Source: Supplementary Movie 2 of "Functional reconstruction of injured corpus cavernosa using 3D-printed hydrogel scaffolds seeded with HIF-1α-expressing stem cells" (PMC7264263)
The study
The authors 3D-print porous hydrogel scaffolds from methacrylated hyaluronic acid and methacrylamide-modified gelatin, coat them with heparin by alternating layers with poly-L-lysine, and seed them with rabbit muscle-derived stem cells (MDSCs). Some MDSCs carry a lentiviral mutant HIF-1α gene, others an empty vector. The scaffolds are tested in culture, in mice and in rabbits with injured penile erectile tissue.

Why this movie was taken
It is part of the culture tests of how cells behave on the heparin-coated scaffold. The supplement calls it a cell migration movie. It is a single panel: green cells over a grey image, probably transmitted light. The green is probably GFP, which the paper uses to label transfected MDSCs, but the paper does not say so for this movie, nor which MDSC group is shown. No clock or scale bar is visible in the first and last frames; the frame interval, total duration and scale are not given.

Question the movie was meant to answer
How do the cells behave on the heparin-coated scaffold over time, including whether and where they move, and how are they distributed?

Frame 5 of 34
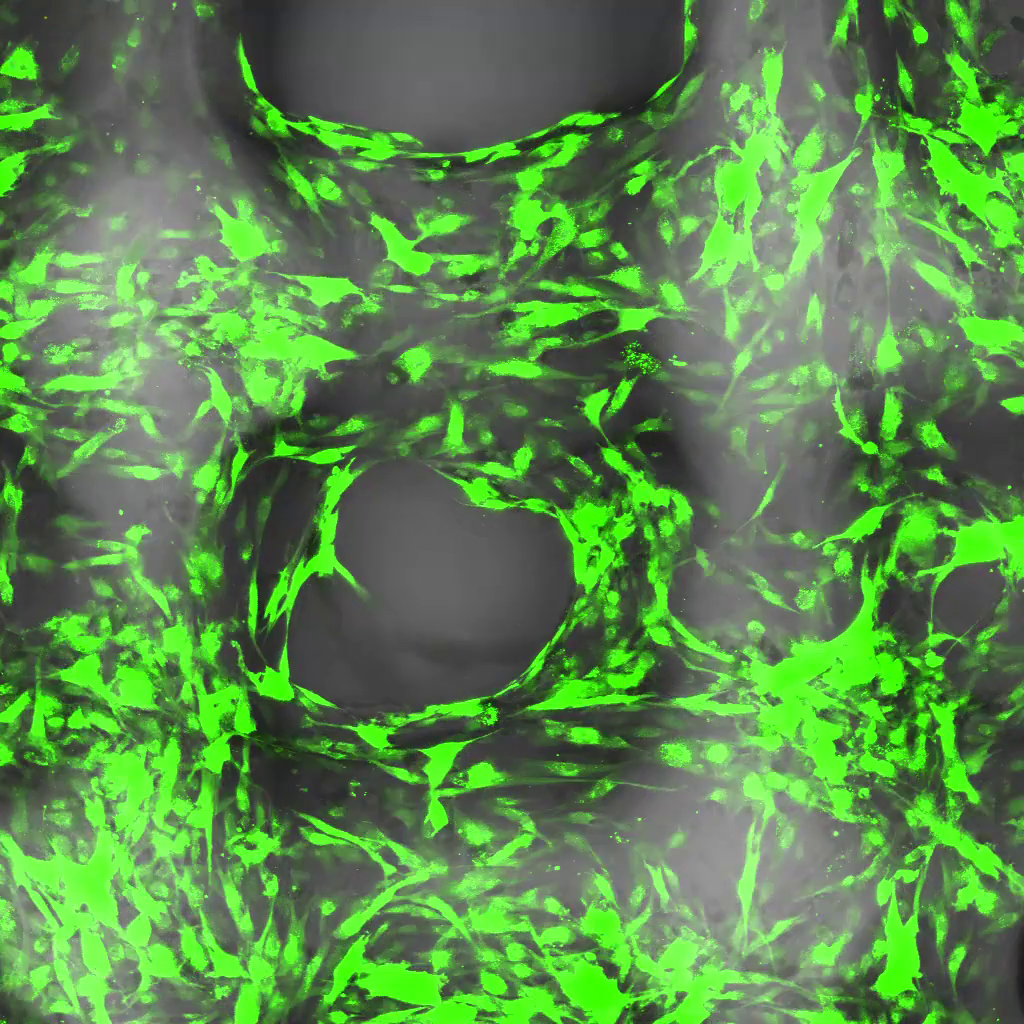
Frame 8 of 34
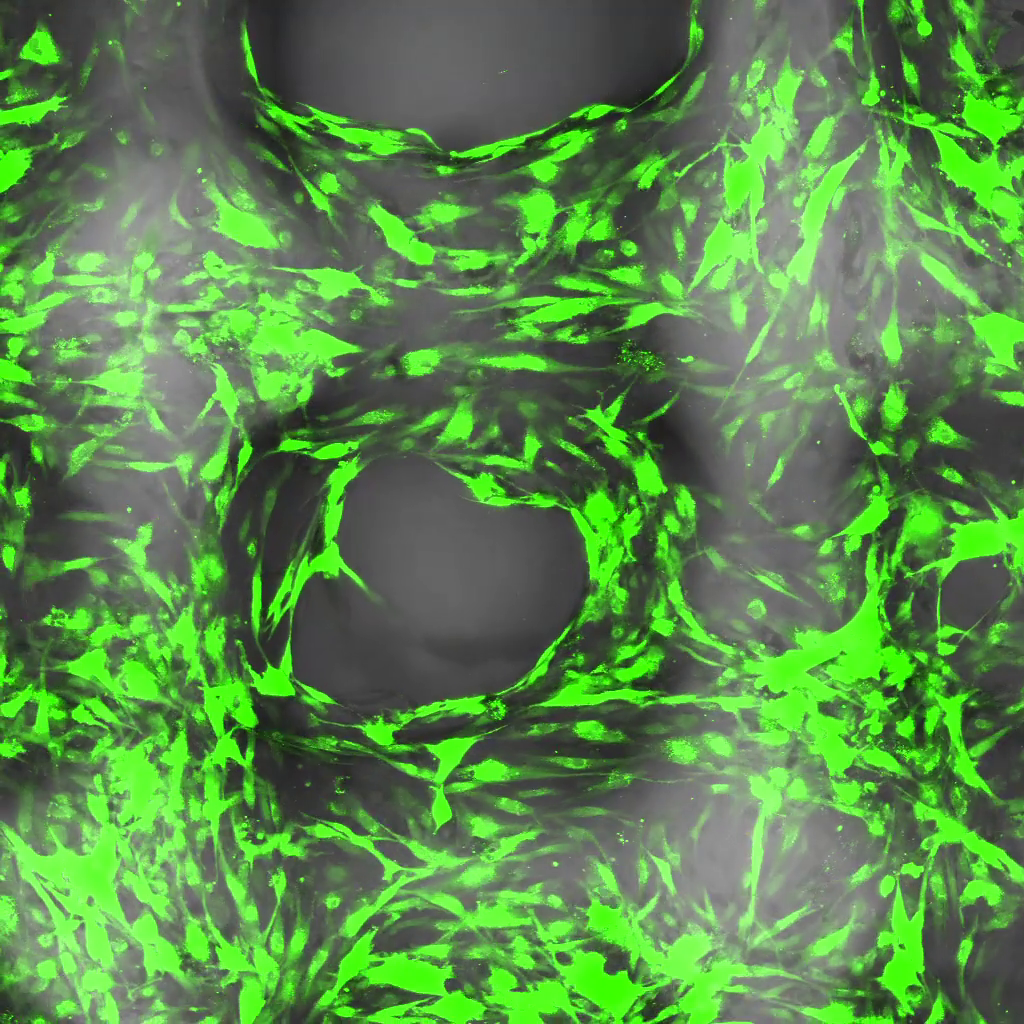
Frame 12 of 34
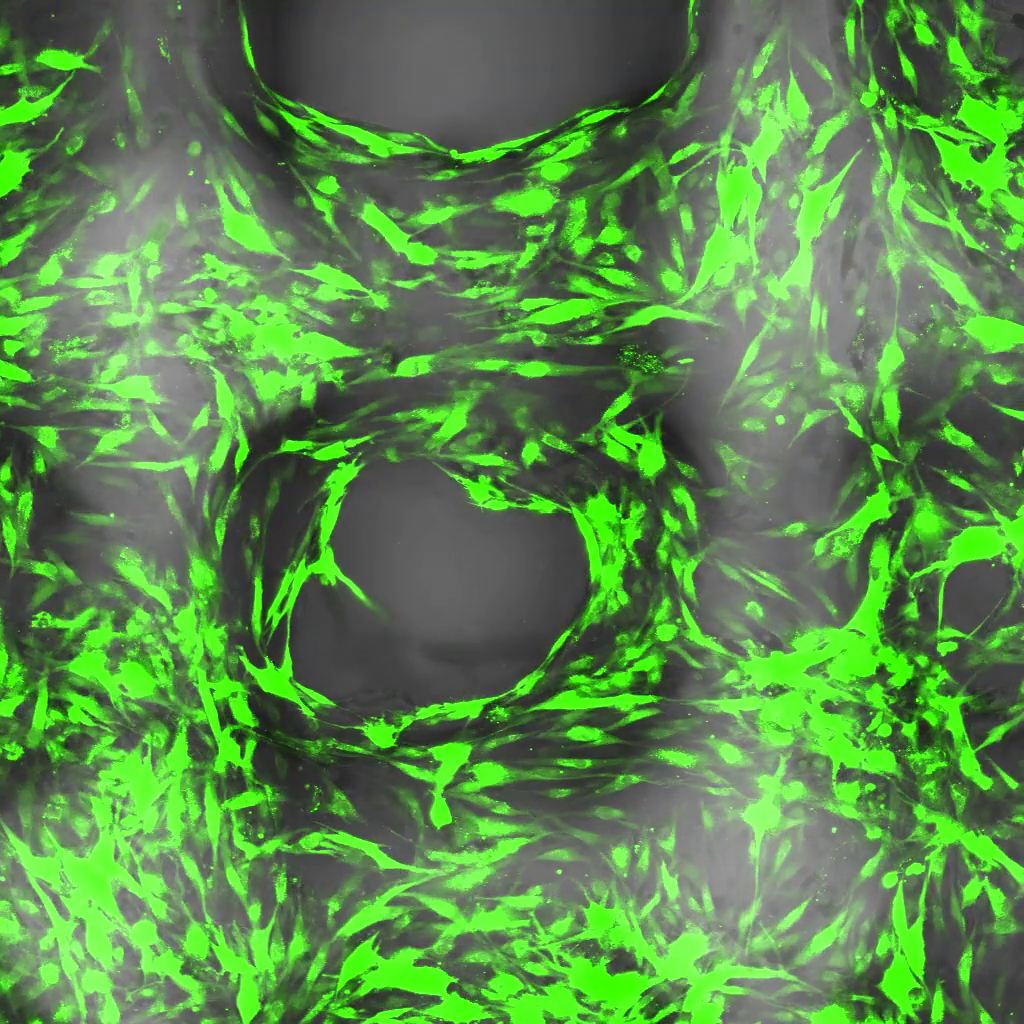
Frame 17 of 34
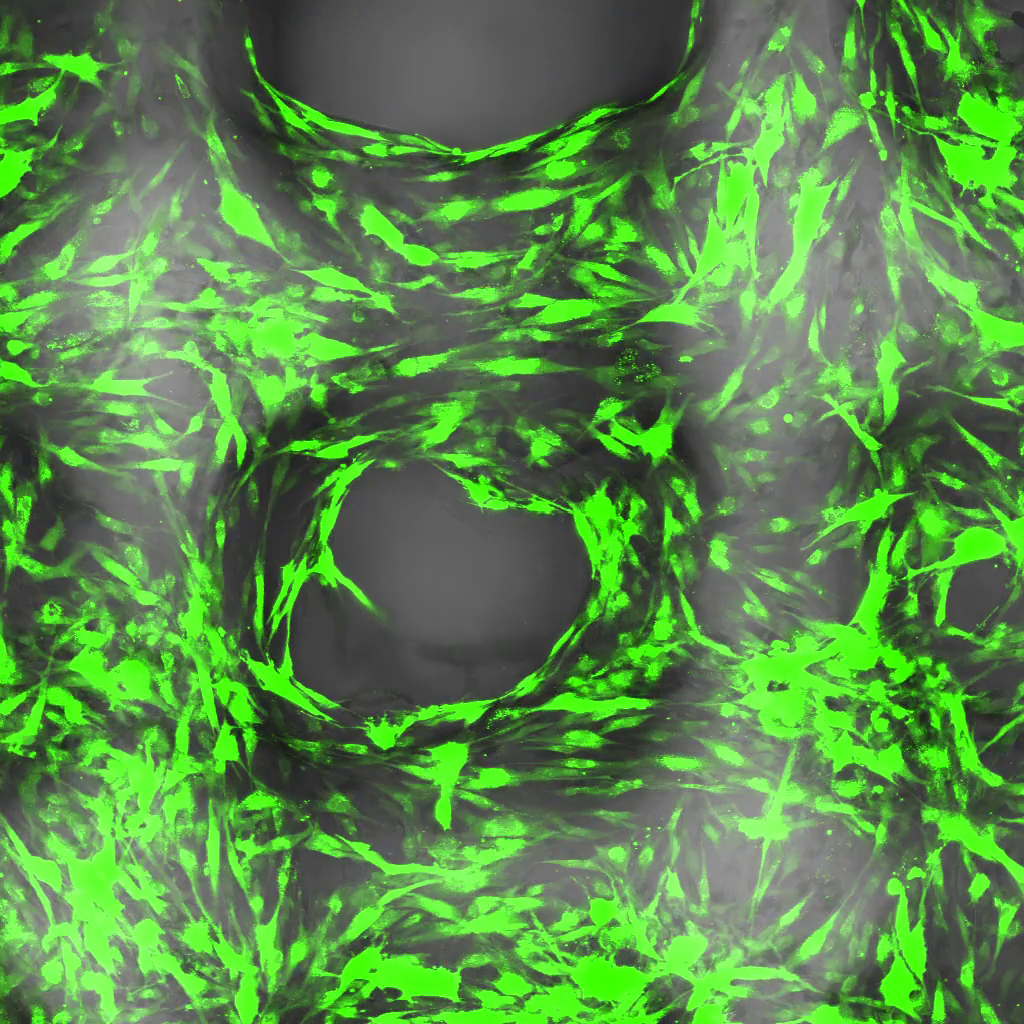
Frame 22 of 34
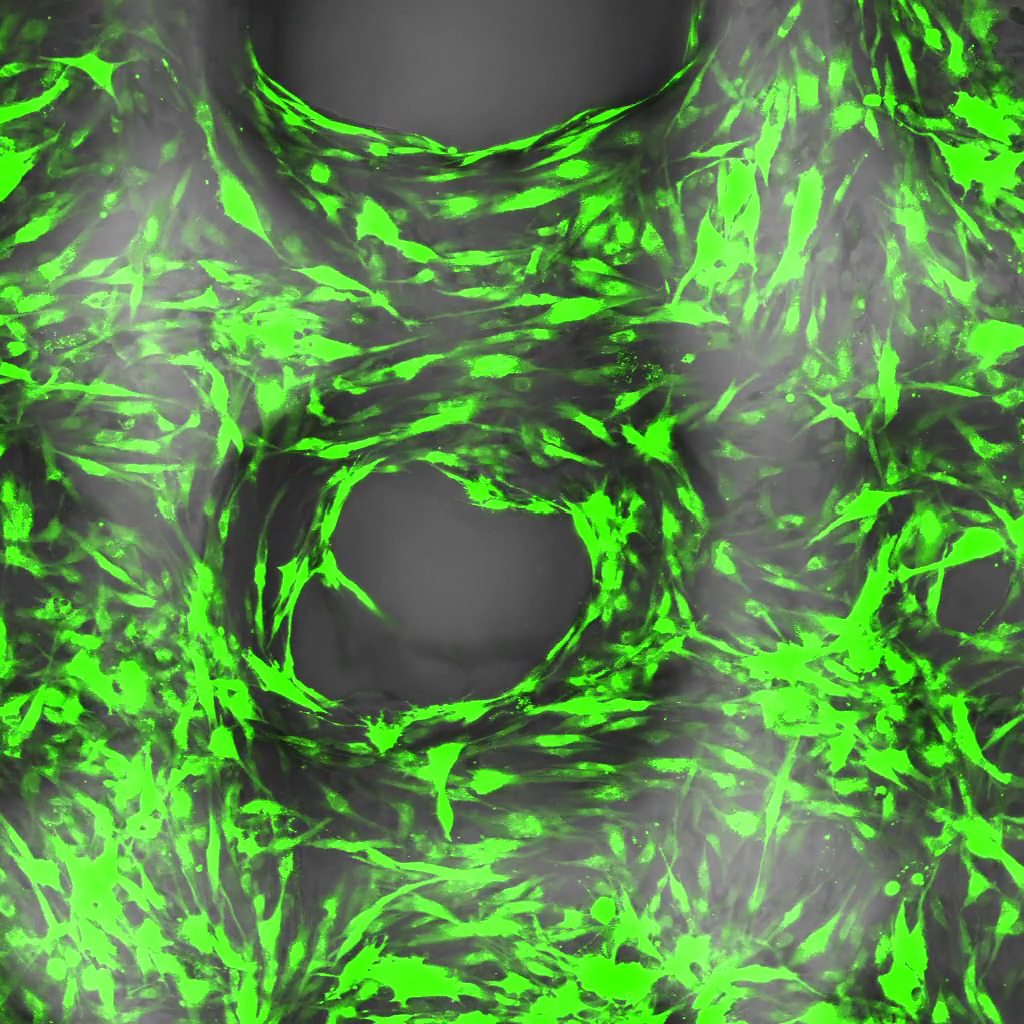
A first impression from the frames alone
Concentric cell alignment spreads several rows from the pore edge while movement slows. Frames: cells between the two main pores and below the central pore start mixed and multipolar. They become long, parallel arcs, and by the late frames the transmitted image there is finely streaked along the same curves. The notes report that movement per frame halves by about frame 22 while alignment keeps building. Established: edges guide cells touching them, and elongated cells align with neighbours as they crowd. Inference: order reaching rows that do not touch the edge needs relay by neighbours, strut tension or a curved surface out of view. The streaks suggest that unlabelled cells or matrix share the order.

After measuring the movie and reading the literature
Cells line up around scaffold pores while slowing
In one movie of a printed gel scaffold, cells around the pores stretch out and line up parallel to the pore edges and struts while movement across the whole field halves; no travelling front of order is seen overall, though single struts are too noisy to rule one out.

Three tests the cause needs cannot be run here: a cell-free surface, 3D shape, and blocked contraction. Only pattern and timing in one movie are seen; cause is inferred.

The cells do become orderly. At first, cells between the pores are short and point many ways; later they lie in long parallel arcs. After registration, order relative to the pore edge rises in every pooled ring to 170 px, most at 50-75 px (0.46 to 0.70). At 50-100 px it rises by more than 0.05 in 10 of 12 sectors of the central pore and 5 of 6 of the upper pore, and the small pore agrees. Some sectors fall at 100-150 px (3 of 12, central), and the fake-pore control is passed by only about 2 SD. Motion halves, from about 2.0 to 1.0 px per frame, everywhere, so slowing is not tied to the pores.

Does order spread from the rim? Pooled over both large pores, no: lag 0.00 frames per px (-0.06 to 0.06), with artificial lags recovered. In single regions the test is weak: 0.08 (-0.12 to 0.40) above the central pore and 0.28 (0.00 to 0.32) below it. These lean towards relay without excluding zero. A very fast front, or one before frame 1, would also be missed. Rim cells are already aligned (0.86) in the first frames.

The late grey streaks are not good evidence for unlabelled cells or matrix: early frames are heavily compressed, many streaks are dim green cells, and grey-only order has no steady trend.

The likeliest account is ordinary. Cells elongate across the field by mid-movie (aspect ratio 1.74 to about 2.5, then 2.13), and local order rises far from pores too (0.53 to 0.65). Rim and struts set the axis: in diagonal sectors of the central pore, cells follow the rim within 50 px (0.77 against 0.39), but at 100-150 px the strut axis fits as well (0.33 against 0.36). Order in the strut above keeps rising after elongation peaks, so neighbour alignment or relay may add to it.

The paper says only that cells were viable and evenly distributed. Supplementary Fig. 14a shows rim-lining and strut-parallel cells without comment. Edge-parallel fibroblasts, rings parallel to pore walls and circumferential fibres at hole edges are published. What remains is a live time course in one movie without clock, scale or control; interest is low.

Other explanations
1. Outward relay from the rim during the movie. For: order falls with distance; outer rows gain more; lag below the central pore 0.28 (0.00 to 0.32), above 0.08 (-0.12 to 0.40). Against: pooled lag zero with positive controls; upper pore -0.04; below the pore the outermost ring loses order. A front faster than about 16 px/frame or before frame 1 would be missed. About 0.2.
2. Strut shape or grooves alone. For: strut axis fits outer rows; strut scaffold in Fig. 2c and Supplementary Fig. 4b. Against: near-rim diagonal cells follow the tangent; cells on the same struts start mixed. No grooves can be made out in Fig. 4b at its resolution. As sole cause about 0.08; as contributor likely.
3. Artefact (compression, drift, focus). For: blocky early frames, stage jumps; fake-pore margin only about 2 SD. Against: registration, and elongation visible by eye. About 0.04.
4. Strut tension. Untested; mean radial flow only -0.06 to 0.05 px/frame. About 0.03.
Motion is weakly tangential within 100 px (0.02-0.28) and separates none of these.

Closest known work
Nearest: PMC8478414 (opened). Same: circumferential fibroblast (3T3) alignment at the edge of circular patterns; in REF cells reduced migration coincides with boundary alignment (radial there). Differs: outer edge of flat islands, not pores in a gel.
PMC3350529 (opened). Same: nuclei, actin and collagen parallel to pore wall as rings. Differs: preosteoblast tissue, weeks, fixed.
PMC9984480 (opened). Same: curvature-guided collective stress-fibre alignment; circumferential fibres at hole edges. Differs: PDMS moulds, preosteoblasts.
PMC9102667 (opened): pore curvature and cell clustering; no concentric alignment in passages read.
PMC11459176, PMC13594122: abstracts only, nematic order in monolayers and myoblasts.
Left as new: only the live time course for this cell type and scaffold.

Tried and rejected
Raw frame difference as speed: inflated by stage jumps. Area-method rise times: intervals too wide. Grey-only orientation: few pixels and compression noise. Radial flow: no consistent signal. Other movies as controls: printer footage. My first claim that order rises at all distances at once in every place: withdrawn after per-region lag fits.

